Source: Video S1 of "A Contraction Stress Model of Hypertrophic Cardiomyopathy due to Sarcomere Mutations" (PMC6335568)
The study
The authors use CRISPR to put HCM mutations in MYH7 or MYBPC3 into one human iPSC line (PGP1), differentiate the cells to cardiomyocytes, and build 3D cardiac microtissues (CMTs) to test what the mutations do to contraction.

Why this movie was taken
It shows the isogenic control tissue, without an HCM mutation, paced electrically at 1 Hz, for comparison with the mutant tissue in Video S2. A CMT is cardiomyocytes mixed with about 7% human cardiac fibroblasts in collagen and fibrinogen, held between flexible PDMS cantilevers whose displacement is used to compute force. CMTs were measured on day 7. Single greyscale panel, apparently transmitted light with no fluorescent marker; 125 frames. Force imaging in the paper was at 25 Hz, but the frame interval of this file is not stated. Scale bar 250 µm.

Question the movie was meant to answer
Does the control tissue move under 1 Hz pacing and, if so, where, how much and with what rhythm?

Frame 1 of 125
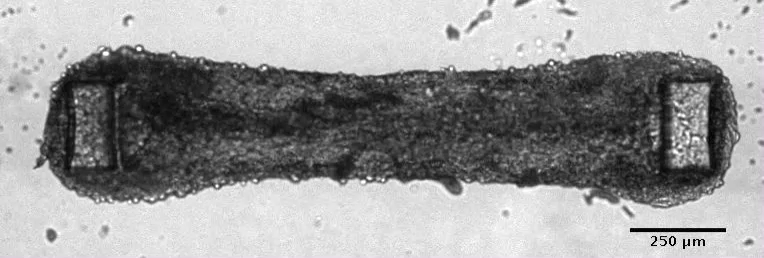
This is a miniature strip of human heart muscle: iPSC-derived cardiomyocytes without an HCM mutation, mixed with a few cardiac fibroblasts in collagen and fibrin. Over days in such gels, the cells, fibroblasts especially, pull on the matrix and compact it around the posts. Here the result is a dense band wrapped around both cantilevers and narrower at its waist than at its ends, as expected when both ends are anchored and the free sides draw inward. The rounded cells along the margin are probably loosely held or dying and bear little load.

In cardiomyocytes generally, a pacing pulse depolarises the membrane, L-type calcium entry triggers release from the sarcoplasmic reticulum, and calcium binding to troponin lets myosin pull on actin; gap junctions help synchronise neighbours. Shortening should then bend the cantilevers toward each other, and their elasticity should help re-lengthen the tissue as calcium is cleared. The recording tests whether this happens with each 1 Hz stimulus, giving a baseline for mutant myosin or myosin-binding protein C.

For now, the tissue is intact and anchored at both ends, so it can transmit force. One frame cannot separate diastole from systole, nor resting tension from active twitch; the cantilever positions here are only the reference.

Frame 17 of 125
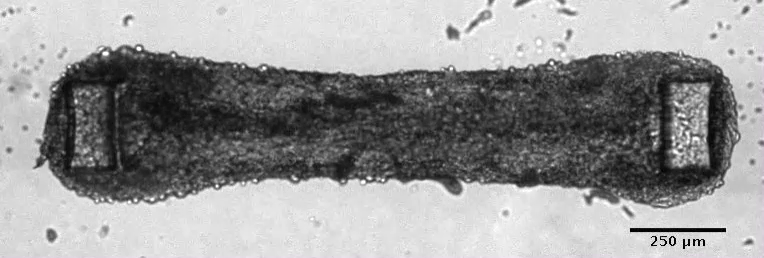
The tissue is mechanically quiet over this stretch, with no twitch. Its only change is a very slow lengthening: from frame 1 to about frame 10 each anchor drifts outward by roughly 0.2-0.4 µm, both ends in opposite directions while free debris stays put, and then holds to frame 17. That looks like the last tail of relaxation from a beat that probably ended before the recording began.

The simplest reading is diastole: between pacing pulses, cytosolic calcium is probably low, troponin-tropomyosin blocks most myosin binding, and the tissue carries mainly resting tension from fibroblasts, matrix and any residual cross-bridges. If the file keeps the paper's 25 Hz, this is about 0.64 s, less than one 1 Hz cycle, so a pause this long is compatible with pacing. Failed capture would look much the same so far. Frames 10-17 can serve provisionally as the resting reference, to be tested when a contraction appears.

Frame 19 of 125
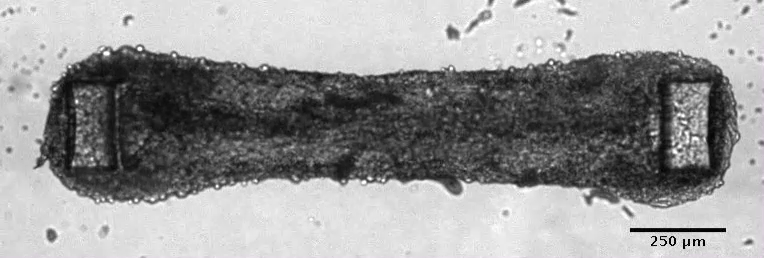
The control tissue is leaving rest: its cardiomyocytes are starting to shorten, and both anchors are pulled inward together. By frame 18 the first trace of movement appears at each end. By frame 19 the post beside the pointed tag has gone about 1.5 µm toward the waist, with its marginal cells, and the opposite post about 1 µm the other way, while loose debris stays put. Inward movement from both sides argues against stage drift.

A pacing pulse has probably just depolarised the tissue, and rising calcium is freeing actin sites for the first force-producing cross-bridges. Motion of the posts, not only of cells, means tension already reaches both anchors, within the same frame or so. The slightly larger shift at the tagged end need not mean that this end fired first; local stiffness or cell density could produce it. The displacement is still small, so continued inward movement should confirm it. It supports treating the preceding quiet stretch as diastole.

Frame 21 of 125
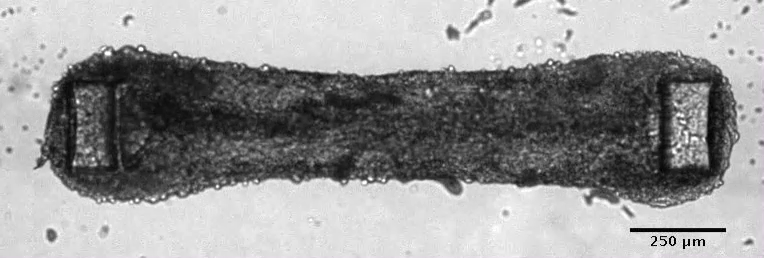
The control tissue is now in a contraction: the shortening that began at frames 18-19 accelerates through frames 20 and 21. The post with the pointed tag, together with its attached marginal cells, advances another 2.3-2.6 µm toward the waist, and the opposite post another 1.4-2 µm from its side, while nearby free debris stays still. The cardiomyocytes are therefore shortening strongly enough to bend both elastic anchors. Underneath, calcium is probably still activating the thin filaments and recruiting cross-bridges; neither is visible here.

Movement shrinks toward the waist, passes through zero just beyond the middle, on the opposite post's side, and reverses there, as in a strip pulled together from both ends. The tagged anchor travels further. A tissue strung between two posts should load both almost equally at this slow speed, so the difference probably reflects unequal effective post stiffness, or how high the tissue sits on each post. Whether the twitch has peaked, and whether it follows 1 Hz, remains open.

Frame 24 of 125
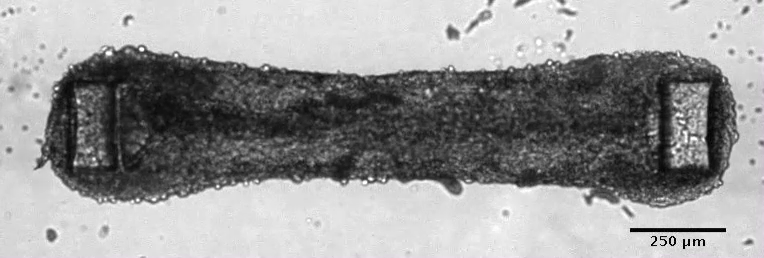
The control tissue is approaching peak contraction: it still shortens, but ever more slowly. The post with the pointed tag, together with its marginal cells, gains another 1.5-2 µm toward the waist between frames 21 and 24, in steps that shrink each frame, and reaches about 5-6 µm from rest. The opposite post gains 1-1.6 µm and is now about 3.5-5 µm inward. The middle of the strip is carried about 2 µm toward the opposite post. Neither anchor returns outward, so relaxation has not begun.

Posts held bent mean the tissue is sustaining tension against their elastic recoil. Cross-bridge attachment still slightly outpaces detachment, probably, and the two are nearing balance. In cardiac muscle generally, calcium is often already falling by peak force, because cross-bridges lag behind it.

If the file keeps 25 Hz, the rise from frame 18 has taken roughly 0.25 s so far. Outward return would confirm a twitch rather than a lasting shift; the rhythm needs a second beat.

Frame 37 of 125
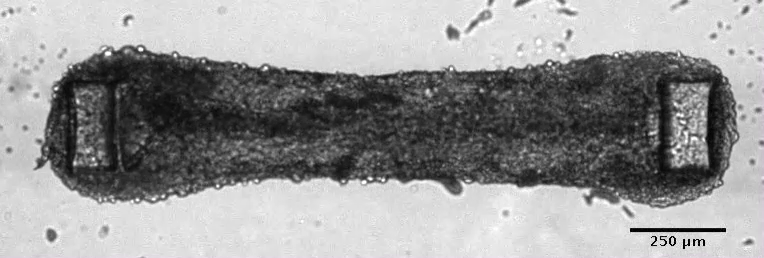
The control tissue has passed its peak and is relaxing slowly, which shows that the earlier movement was a twitch rather than a lasting shift. Shortening creeps to its maximum at about frames 26-28, with the tagged post roughly 5.5-7 µm and the opposite post 3.5-5 µm inward of rest. Both then ease outward at a nearly steady pace. By frame 37 the tagged post has given back only about 1.5-2 µm and the opposite post about 1 µm, so roughly three quarters of the peak shortening is still held.

Underneath, calcium is probably being cleared by SERCA and the sodium-calcium exchanger, so thin filaments switch off and cross-bridges gradually detach. The stored elastic energy of the bent cantilevers pulls the tissue back to length as its force declines. A slow, almost linear fall means that many cross-bridges probably still bear tension.

This is therefore not yet diastole. No second contraction is visible. If the file keeps 25 Hz and pacing captures each stimulus, the next should begin near frames 43-44.

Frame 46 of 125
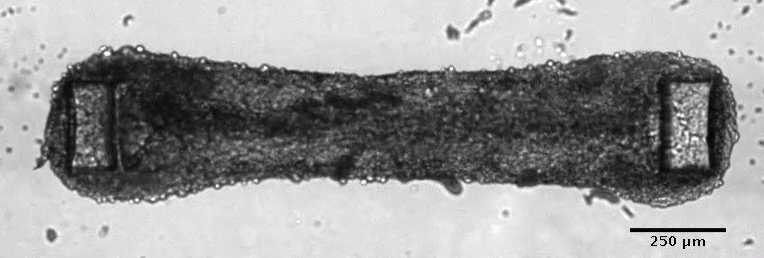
The control tissue is still relaxing from its first twitch: it lengthens steadily and no second twitch interrupts it by frame 46. Between frames 37 and 46 the tagged post moves outward by about another 1.5 µm and the opposite post by about 1 µm. At frame 46 a little under half of the peak shortening remains. The decline is slow and nearly even up to about frame 45, and it begins to quicken at the end. Calcium is probably falling, but enough cross-bridges stay attached to keep the cantilevers bent.

A beat expected near frames 43-44 at 25 Hz has not appeared. Either the file does not run at 25 Hz, so that a 1 Hz cycle spans more frames, or the tissue did not respond to that pulse. At 25 Hz this twitch would already have lasted about 1.1 s. A pulse would then have met muscle that was still contracted and possibly still refractory. The next contraction's timing, and especially the interval after it, should help separate these.

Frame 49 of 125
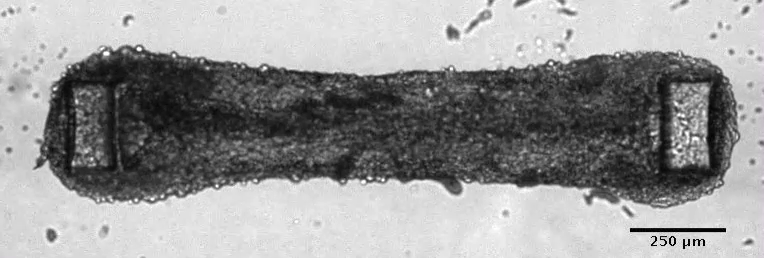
The control tissue enters the fast phase of its relaxation. In three frames, 46 to 49, it gives back more length than in the eight before: the tagged post moves about 1.4 µm outward and the opposite post about 1 µm, with free debris still. Only about a fifth of the peak shortening remains at frame 49. The lengthening rate is now more than twice that of the preceding slow phase.

Slow then fast relaxation is known from isolated cardiac myofibrils. There, cross-bridges first detach while sarcomeres hold their length, and then some sarcomeres give and the rest of the force collapses. A similar sequence is possible here, but calcium falling below the activation threshold or electrical repolarisation could also set the break, and none of these is visible.

The wait is now about 31 frames from the onset near frame 18, with no inward reversal. A 30 Hz file predicted a new beat at frames 48-49, and a small start is not quite excluded. An onset near frames 68-70 would fit either one skipped pulse at 25 Hz or one beat per second at about 50 Hz.

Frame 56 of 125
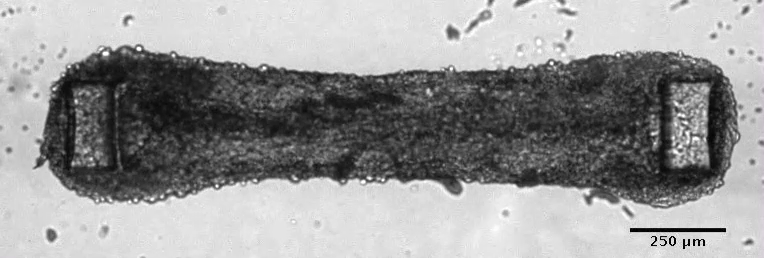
The control tissue completes its relaxation and reaches diastole. From frame 49 the last fifth of the shortening is released: the tagged post moves about 1-1.5 µm outward and the opposite post about 0.6-1 µm. Most of this is done by about frame 52-53, after which only a faint outward settling of a few tenths of a micrometre continues to frame 56. Both anchors are then back at their pre-beat positions, so the twitch left no residual shortening that I can measure. Cross-bridges are probably mostly detached, leaving resting tension balanced against the cantilevers.

The whole twitch thus spans about 35 frames, from frame 18 to about 53. That is roughly 1.4 s at 25 Hz and 0.7 s at 50 Hz; only the second fits inside a 1 Hz cycle. The inward pull that a 30 Hz file predicted by frames 50-51 did not come, so one beat per second at 30 Hz no longer fits. At 25 Hz, the pause implies a pulse that failed to capture. That first beat could also have been spontaneous, since no stimulus marker is visible.

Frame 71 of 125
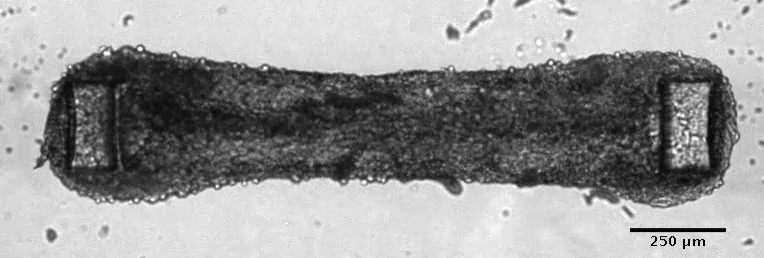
The control tissue starts a second contraction, after holding its diastolic length through frame 69. By frame 71 the post beside the pointed tag has moved about 2-2.4 µm toward the waist and the opposite post about 1.4-2 µm from its side, while free debris stays put. A recurrence at both anchors, in the same directions and again almost simultaneously, points to a repeated whole-tissue twitch. Calcium is probably rising again and recruiting cross-bridges.

The onset at frame 70 follows the first by about 51-52 frames. That is just over 2 s at 25 Hz, as if every other stimulus were captured, or close to 1 s at 50 Hz. One interval cannot decide between these: regular 1 Hz capture at 50 Hz and alternate capture at 25 Hz both predict a third onset near frames 121-122. A visible beat near frames 95-97 would instead favour 25 Hz with one skipped beat. The roughly 35-frame length of the first twitch favours the faster rate, because at 25 Hz it would outlast a 1 Hz cycle.

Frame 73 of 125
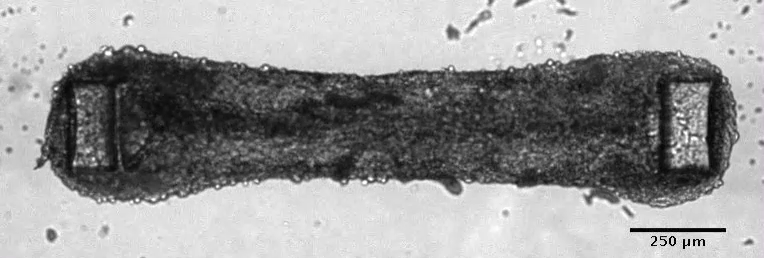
The control tissue is in its second contraction: the shortening that began at frame 70 continues through frames 72 and 73. The tagged post advances about another 2-2.5 µm toward the waist, for a total of about 4-5 µm since frame 69, and the opposite post reaches about 2.5-4 µm inward, while nearby free debris stays put. The displacement shrinks toward a still point just beyond the middle, on the opposite post's side, and changes direction there, as in the first beat.

This repeats the first twitch in pattern, size and speed, so the cardiomyocytes are probably developing similar tension on each activation, with calcium rising and cross-bridges being recruited as before. Similar strength after a full diastole suggests that relaxation restored the contractile state. No plateau or outward return is visible yet. The onset near frame 70 stands, but one interval still cannot separate 1 Hz at 50 Hz from skipped or spontaneous beats at 25 Hz.

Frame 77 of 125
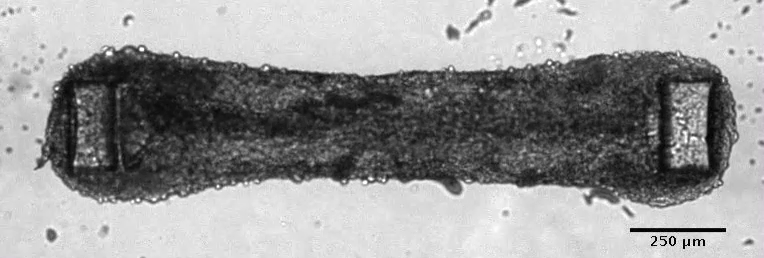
The control tissue is at the peak of its second contraction: shortening slows sharply and tension is sustained. After the rapid pull up to frame 73, the tagged post and its marginal cells gain about another 1.5-2 µm toward the waist by frame 77, and the opposite post about 1-1.5 µm, while nearby free debris stays put. There is no outward return yet.

The bent cantilevers are pulling back, so the cardiomyocytes must still be generating enough force to balance them. Cross-bridge attachment and detachment are probably close to equilibrium, even if calcium is already falling.

Total travel since frame 69 is about 5.5-7 µm at the tagged post and 3.5-5 µm at the opposite one, matching the first twitch within measurement error, and the time to peak, about 8 frames, also matches. This strengthens the case for consistent activation, but not for either frame rate. If relaxation also matches, the tissue should lengthen slowly until about frames 96-97, then quickly, and be back at rest near frame 104.

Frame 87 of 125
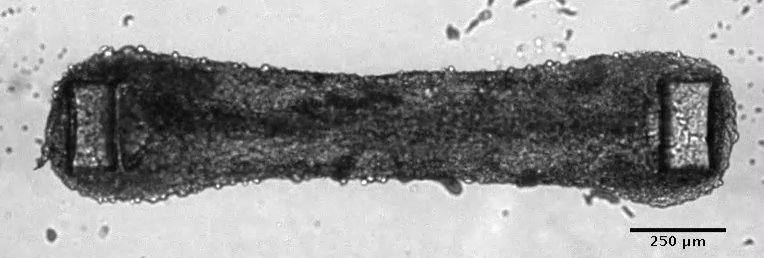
The control tissue begins to relax from its second contraction, slowly, and is far from diastole. The anchors hold their peak until about frame 80, then ease outward at an even pace: by frame 87 the tagged post has given back about 1.5 µm and the opposite post about 1 µm, while nearby free debris stays put. Roughly three quarters of the peak shortening is still held, the same fraction as at the matching stage of the first beat.

Calcium is probably being cleared and cross-bridges detaching, letting the cantilevers re-lengthen the tissue. The even, shallow slope means that active force falls only gradually, so many cross-bridges probably still carry load.

The repeated rise, peak and slow decline supports a reproducible twitch. The frame-rate question remains. A beat near frames 95-97, as a 25 Hz file with one skipped stimulus would predict, would have to start from a tissue still partly contracted; regular 1 Hz at 50 Hz or alternate capture at 25 Hz predicts the next onset near frames 121-122.

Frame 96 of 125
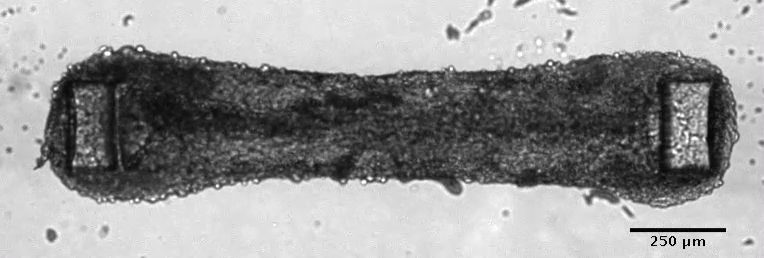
The control tissue is still relaxing from its second twitch, with no third twitch through frame 96. Since frame 87 the tagged post has moved outward by about another 1.5 µm and the opposite post by about 1 µm, at the same even pace as before, while free debris stays put. About half of the peak shortening remains at frame 96. Calcium is probably falling, but a substantial share of cross-bridges still bears tension against the bent cantilevers. The slow phase of this decline overlays that of the first beat closely.

The absence of any inward reversal weakens the case for an early beat at 25 Hz, although a very small start at frame 96 could hide in the outward motion. At 25 Hz a pulse in this window would reach muscle still half contracted, perhaps still refractory, so a missed response would not be surprising. If the first beat is a guide, lengthening should now quicken and reach rest near frame 104, with the third beat due near frames 121-122.

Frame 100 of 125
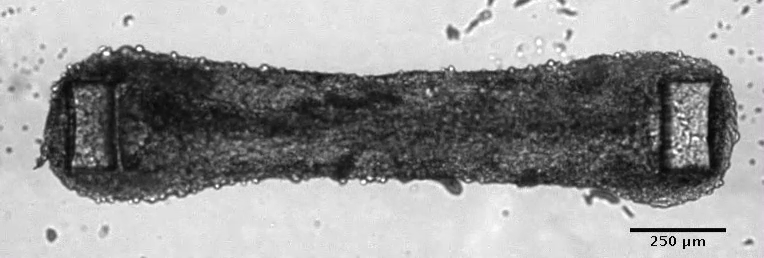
The control tissue relaxes fast. Between frames 96 and 100 the tagged post moves outward by about 1.7-1.9 µm and the opposite post by about 1-1.5 µm, and the remaining shortening drops from about half of the peak to under a quarter. The switch from slow to fast lengthening comes near frame 97, about 27 frames after onset, as in the first beat. Something that recurs at a fixed delay probably times it: loss of thin-filament activation as calcium falls, or sarcomeres giving way once enough cross-bridges have detached. The frames cannot tell these apart.

No inward pull interrupts this, so an early beat at 25 Hz is excluded, and a single randomly missed stimulus no longer explains the record. At 25 Hz, the tissue would have to miss a pulse on both occasions. That is possible as regular alternate capture, because the twitch would then last about 1.4 s and the muscle could still be refractory; slow spontaneous beating is another option. Regular 1 Hz at about 50 Hz remains simple, with a twitch of about 0.7 s. Frames 121-122 will test regularity, not frame rate.

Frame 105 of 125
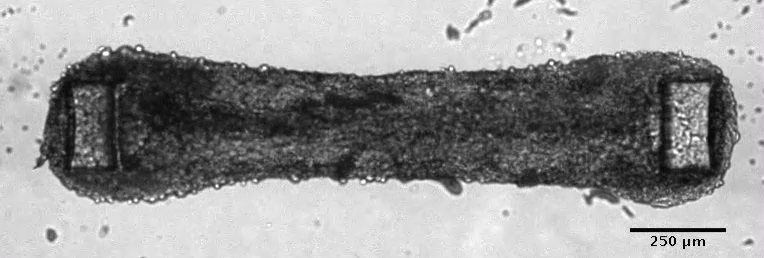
The control tissue completes its second relaxation and reaches diastole. From frame 100 the tagged post moves outward by about 1-1.3 µm and the opposite post by 0.5-0.9 µm, most of it by frame 103, and by frame 105 both lie within a few tenths of a micrometre of their resting positions. Thin filaments are probably mostly switched off, leaving resting tension balanced against the cantilevers.

The second twitch has therefore also lasted about 35 frames, and it returns to the same length as the first. Complete return matters biologically: no resting tension accumulates from beat to beat that this movement can resolve. The relaxation ran smoothly, without a visible after-contraction or local twitching. Spontaneous calcium release strong enough to move a post is not evident, though weaker or unsynchronised release would be invisible here. The third onset is still due near frames 121-122.

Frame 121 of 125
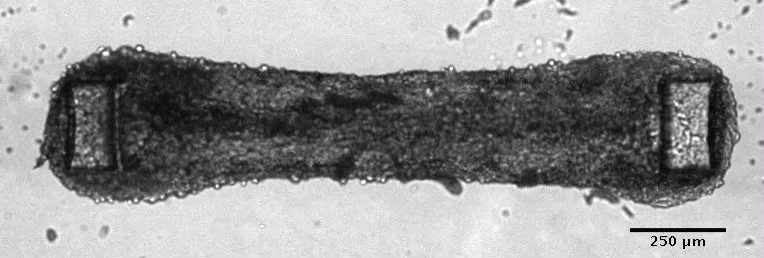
The control tissue rests in diastole through frame 120 and may be just beginning its third twitch at frame 121. From frame 105 only the last few tenths of a micrometre of outward settling occur, and both anchors then hold their places relative to free debris. At frame 121 the tagged post lies about 0.4 µm inward and the opposite post about 0.2-0.3 µm inward. Opposite shifts at the two ends suggest shortening, but they are small and coincide with an image-encoding change of texture, so the next frames must confirm them. Calcium is probably low through most of this stretch, with the cantilevers balancing resting tension.

From the end of the second twitch, near frame 104, the tissue has been at rest for about 17 frames, much like the roughly 17 frames between the first twitch's end and the second onset. That is compatible with a regular beat. A clear inward pull should appear by about frames 122-123; continued quiet would argue against a strictly regular interval, whichever frame rate is right.

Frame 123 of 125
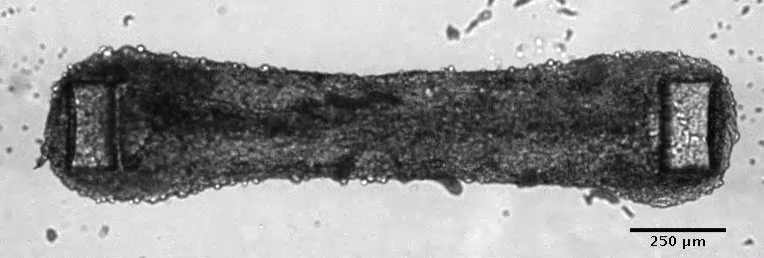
The control tissue is starting its third contraction, right when a regular rhythm predicted. From rest, the post with the pointed tag and its marginal cells shift toward the waist by about 1.5 µm at frame 122 and about 2.5-3 µm by frame 123. The opposite post moves the other way by about 1 µm and then about 2 µm, while nearby free debris stays put. As in both earlier beats, calcium is probably rising and recruiting cross-bridges, so tension bends both anchors.

The onset at frames 121-122 comes 51-52 frames after the second, matching the first interval to within about a frame. That regularity makes haphazard capture or irregular spontaneous firing unlikely. It fits one beat per pulse at roughly 50 Hz, the simplest reading if pacing was indeed 1 Hz. Alternate capture or steady automaticity near 0.5 Hz at 25 Hz remains possible. The file ends at frame 125, too soon to compare this beat's full rise and recoil.

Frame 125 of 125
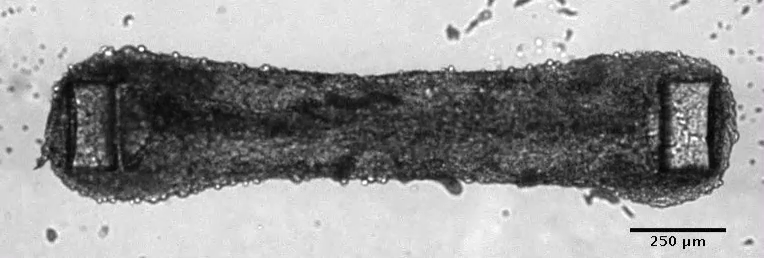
The control tissue is still shortening in its third contraction when the file ends. From frame 123 to 125 the tagged post and its marginal cells move about another 2 µm toward the waist, and the opposite post about 1-1.7 µm from its side, while free debris holds still. Total travel is about 4.5-5 µm and 3-4 µm, roughly four fifths of the peak in the earlier beats and close to the second beat at the same stage. Calcium is probably still recruiting cross-bridges faster than the cantilevers' recoil can oppose them. Peak and relaxation fall outside the record.

So the control tissue does contract: three beats, 51-52 frames apart, draw both anchors inward, by roughly 5.5-7 µm and 3.5-5 µm in the two complete beats. Each twitch peaks in about 9 frames, relaxes over some 25 more, and is followed by about 17 frames of rest. The unequal travel probably reflects effective stiffness or tissue height rather than one-sided contraction. The regularity fits 1 Hz capture if the file runs near 50 Hz; without timestamps or a stimulus marker, alternate capture or spontaneous beating at 25 Hz remains possible. Force cannot be derived without cantilever stiffness.

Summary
This tissue is an HCM-mutation-free heart-muscle strip of iPSC-derived cardiomyocytes with some fibroblasts, anchored on two elastic cantilevers. When its cardiomyocytes are activated, calcium (not visible here) should let myosin pull on actin. Shortening then bends both anchors, whose recoil helps re-lengthen the tissue.

The tissue rests until about frame 17, then begins to contract near frames 18, 70 and 121-122. In the two complete beats, shortening is fast for about 4-5 frames, slows, and peaks at about frames 26-28 and 77-79. Relaxation is long and has two phases. The tissue lengthens slowly and evenly until about frames 45 and 97, when about half of the shortening remains, then quickly, and it is back at rest by about frames 53 and 104. Each twitch lasts about 35 frames and is followed by about 17 frames of diastole. The third beat is still rising when the file ends at frame 125.

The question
Largely answered. The control tissue moves, at both ends. The anchor beside the pointed tag goes inward by about 5.5-7 µm and the opposite anchor by about 3.5-5 µm in each complete beat, roughly 9-12 µm together, or 0.6-0.8% of the distance between them. Motion reverses direction just beyond the middle of the strip, on the opposite anchor's side. Onsets are 51-52 frames apart and the two complete beats overlay closely, so the rhythm is regular. That is 1 Hz if the file runs near 50 frames per second, but about 0.5 Hz at 25. The faster rate is the simpler reading: a 35-frame twitch lasts about 0.7 s there, whereas at 25 frames per second it would last 1.4 s and outlive a 1 Hz cycle. The companion mutant tissue beats every 26 frames, exactly half the interval. So either the two files were saved at different rates, or the control answers only every second pulse. Without timestamps or a stimulus marker, 1 Hz capture is unproven, and without cantilever stiffness, force is unknown.

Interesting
1. The two anchors move unequally, by a factor of about 1.3-1.6. Both should bear nearly equal tension, so the less mobile one may be effectively stiffer or hold the tissue lower. I am confident of the asymmetry, less so of its cause. Calibrating each cantilever, measuring tissue height from the side and mapping strain would test this.

2. Relaxation changes from slow to fast at a fixed delay of about 27 frames after onset, in both complete beats. I am confident of the two phases. They could reflect calcium falling below the activation threshold, or sarcomeres giving way once enough cross-bridges have detached, as in isolated myofibrils; my confidence in either is low. Simultaneous calcium imaging and sarcomere tracking would separate them. It matters because HCM mutations can slow relaxation: MYH7-R403Q engineered tissues had longer relaxation and a half-height twitch width of about 183 ms against 99 ms in isogenic controls at 1 Hz (PMC10523579). This control's half-height width is about 25 frames, 0.5 s at 50 frames per second, so it is slow even before any mutation.

3. The tissue shows no after-contractions and returns to the same resting length after each complete beat, suggesting stable calcium handling or strong electrical coupling. My confidence is moderate for large events and low for small ones. Calcium imaging during pacing pauses and at faster rates would reveal hidden local release.

